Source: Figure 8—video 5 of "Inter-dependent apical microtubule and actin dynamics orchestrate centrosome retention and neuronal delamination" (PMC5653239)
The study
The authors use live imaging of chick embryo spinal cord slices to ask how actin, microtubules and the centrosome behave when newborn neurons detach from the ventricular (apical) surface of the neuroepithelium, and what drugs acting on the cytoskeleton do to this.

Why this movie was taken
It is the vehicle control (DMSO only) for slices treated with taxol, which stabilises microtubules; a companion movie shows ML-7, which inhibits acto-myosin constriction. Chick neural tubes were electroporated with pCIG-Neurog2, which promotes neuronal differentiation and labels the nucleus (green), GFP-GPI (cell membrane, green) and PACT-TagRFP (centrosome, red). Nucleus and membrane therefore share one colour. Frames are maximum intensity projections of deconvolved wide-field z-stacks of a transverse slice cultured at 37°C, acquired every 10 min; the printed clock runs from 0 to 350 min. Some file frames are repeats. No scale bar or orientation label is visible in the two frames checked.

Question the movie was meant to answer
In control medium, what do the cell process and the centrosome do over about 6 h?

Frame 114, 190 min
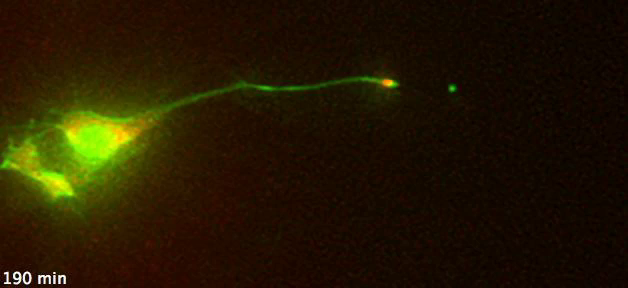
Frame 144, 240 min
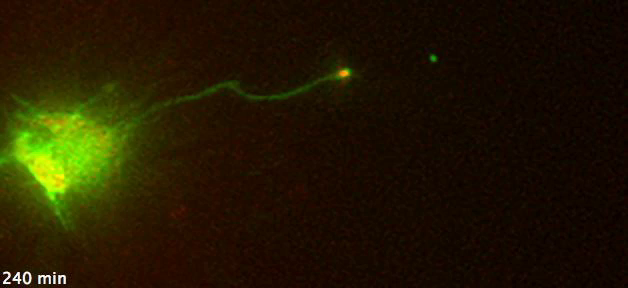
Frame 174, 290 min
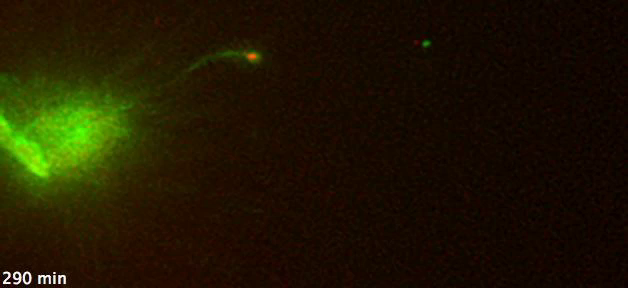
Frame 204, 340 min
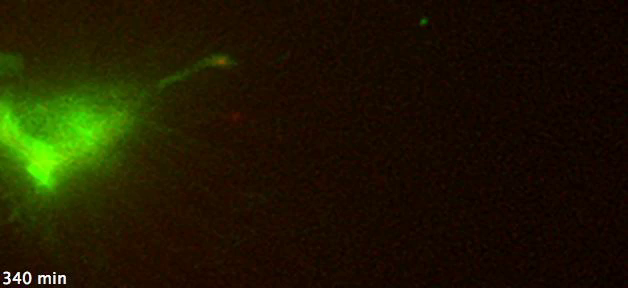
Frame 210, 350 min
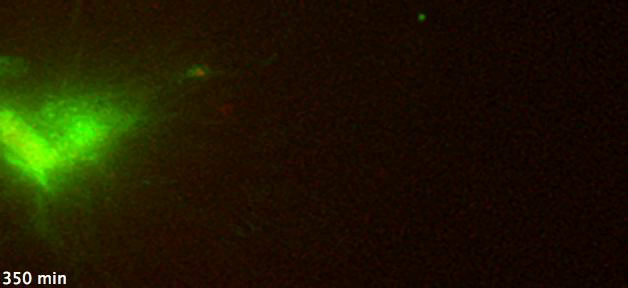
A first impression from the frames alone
Centrosome and membrane tip move in opposite directions late in withdrawal, and the thread points at the remnant. Seen: from 310 to 330 min the PACT focus moves somaward while a fine GFP-GPI thread beyond it lengthens apically to about half the remaining gap. At 330 min the thread lies close to the straight line from centrosome to remnant. At 350 min a faint streak lies roughly on the same line. Until then the visible membrane ended close to the centrosome. Established: in chick spinal cord the centrosome is kept by the neuron and travels with the process. Inference: the centrosome can leave the membrane tip and move inside the process, possibly by microtubule motors. The thread's alignment suggests it follows the vacated track or an unseen membrane tether, rather than exploring at random. Limits: one cell, a dim PACT focus, and defocus in these frames.

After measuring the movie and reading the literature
Thin thread appears beyond centrosome during late withdrawal
In one newborn chick neuron filmed pulling away from the ventricle, a membrane thread about 18 micrometres long appeared beyond the centrosome while the centrosome moved back towards the cell body, then faded within about 20 minutes; a second neuron that could be tested did not do this.

Limits first: this is one episode in one cell. The only other cell that could be tested, the PACT-marked withdrawing process in Figure 9-video 3, shows no thread in 15 sampled file frames. There are no z-stacks, and no test of force or cytoskeleton.

When a newborn spinal neuron leaves the ventricle it sheds its apical tip, keeps its centrosome and withdraws its long process. Here the remnant is separate by about 170 min, and until 300 min contiguous membrane reaches only 7-16 px past the PACT focus, except for a short curved spike at 270 min.

The reported divergence is in the pixels. Against the remnant, from 310 to 330 min the centrosome recedes 51 px (about 9 um) and the membrane end advances about 27 px, leaving a continuous thread of about 103 px (18 um) at 330 min. Its signal is 9-14 times local noise, against 1-3 in the same bins at 280-300 min, and it is absent on axes rotated 40-70 degrees. At 340-350 min only fragments remain. The 320-min end is faint: a strict threshold would show an apparent retreat before the 330 advance.

The thread was preceded by a reversal. At 300-310 min the centrosome moved about 29 px apically, and the shaft brightened about three- to four-fold. The soma hardly shifted, so the cell did not drift as a whole, though its bright apical edge moved outward 45 px. This could be real re-extension or a change in depth; the remnant's stable width excludes only a global refocus.

The alignment does not support a tether or vacated track. The thread is curved, its distal slope is 15-22 degrees where the remnant lies at 0-8 degrees, and it swings across the line. The gap ahead is empty at this sensitivity. Any protrusion along the apico-basal axis would point roughly that way.

I favour a transient thin protrusion, with the centrosome in the swelling at the end of the thicker process, at about 50%. Against this, the thread near the focus is as bright as the shaft. Rivals are a process passing through the imaged depth and a centrosome sliding inside a continuous process.

Figure 8E shows this cell but stops at 280 min; Figure 10's model and the text read do not include the event. The nearest opened case is retinal neuroblasts whose cilium moved basally before detachment. In 20 of 20 retinal ganglion cells the centrosome stayed with the tip. What is left as new is one post-abscission case, of modest interest.

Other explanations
1. A process of the same cell, already there, enters the imaged depth at 310-330 and leaves (about 25%). For: soma and shaft blurred from about 240 min; shaft and soma edge brighten abruptly at 310 then fall; fragments at 340-350. Against: no comparable thread at 170-260 when the process was sharp; remnant focus stable, though that does not report process depth.
2. The centrosome slides somaward inside a re-extended, nearly stationary process (about 20%). For: 320-330 is mostly centrosome retreat; membrane of similar brightness on both sides. Against: a membrane swelling moves with it; 10-min sampling.
3. Tether or retraction fibre to the remnant (about 3%). Against: gap beyond the tip empty at 330 (S/N 1-3); none seen at 170-260 soon after abscission; distal slope off and swinging. A fibre below detection is not excluded.
4. Neighbouring cell's process (about 2%). Against: continuous with the labelled tip; no other labelled cell nearby in view.
5. Noise or codec: excluded by checks.
6. Primary cilium: 1-1.3 um in this tissue, not 18 um.

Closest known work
Nearest opened: PMC4823885 (by keyword). In two zebrafish retinal neuroblasts the cilium moved basally before apical detachment and the process later reached it. Same: cilium/basal body behind the membrane tip. Different: before detachment, no new membrane thread. Left as new: separation after abscission, with membrane extending as the centrosome recedes, in one chick cell.
PMC5653239 (source, opened): centrosome passes basally through a thinned bridge at abscission (Fig 8A); separation hours earlier and before scission.
PMC7252506 (opened by keyword; same preparation): retained Arl13b particle stays at the tip of the withdrawing process, reaching about 1.3 um; no long thread in passages read.
PMC1636330 (opened by keyword): centrosome stays with the retracting tip in 20/20 zebrafish retinal ganglion cells; the present cell differs transiently.
PMC8995095 (opened by keyword): lateral protrusions and fine filopodia on attached chick apical endfeet, lateral protrusions withdrawn before delamination; same class of protrusion, other stage.
PMC10482005 (opened by keyword): chick process detaches, leaves a stump and retracts; no thread in passages read.
PMC6584357 (abstract only): transient basal protrusions of differentiating zebrafish spinal neurons.
Das and Storey 2014, PMC4066580: could not be opened, so it may contain a similar case.

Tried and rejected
Whole-cell drift (soma shift about 0-3 px at 310 while the centrosome moved 29 px; the soma is cut by the frame edge, so this is approximate). Global refocus. Repeated frames or compression. Tether. Cilium. Rotated-axis test shows the thread is real but does not test aim, since every process runs along the same apico-basal axis. Wrong remnant pick at 200-ish min in a check, corrected; plotting in a check failed after the numbers printed. Isolated 'beyond' detections at 340-350 with implausible y jumps were ignored. My earlier reading of the upper process in Fig 9-video 3 as a possible repeat is withdrawn after Fig 9D. Searches found no report.

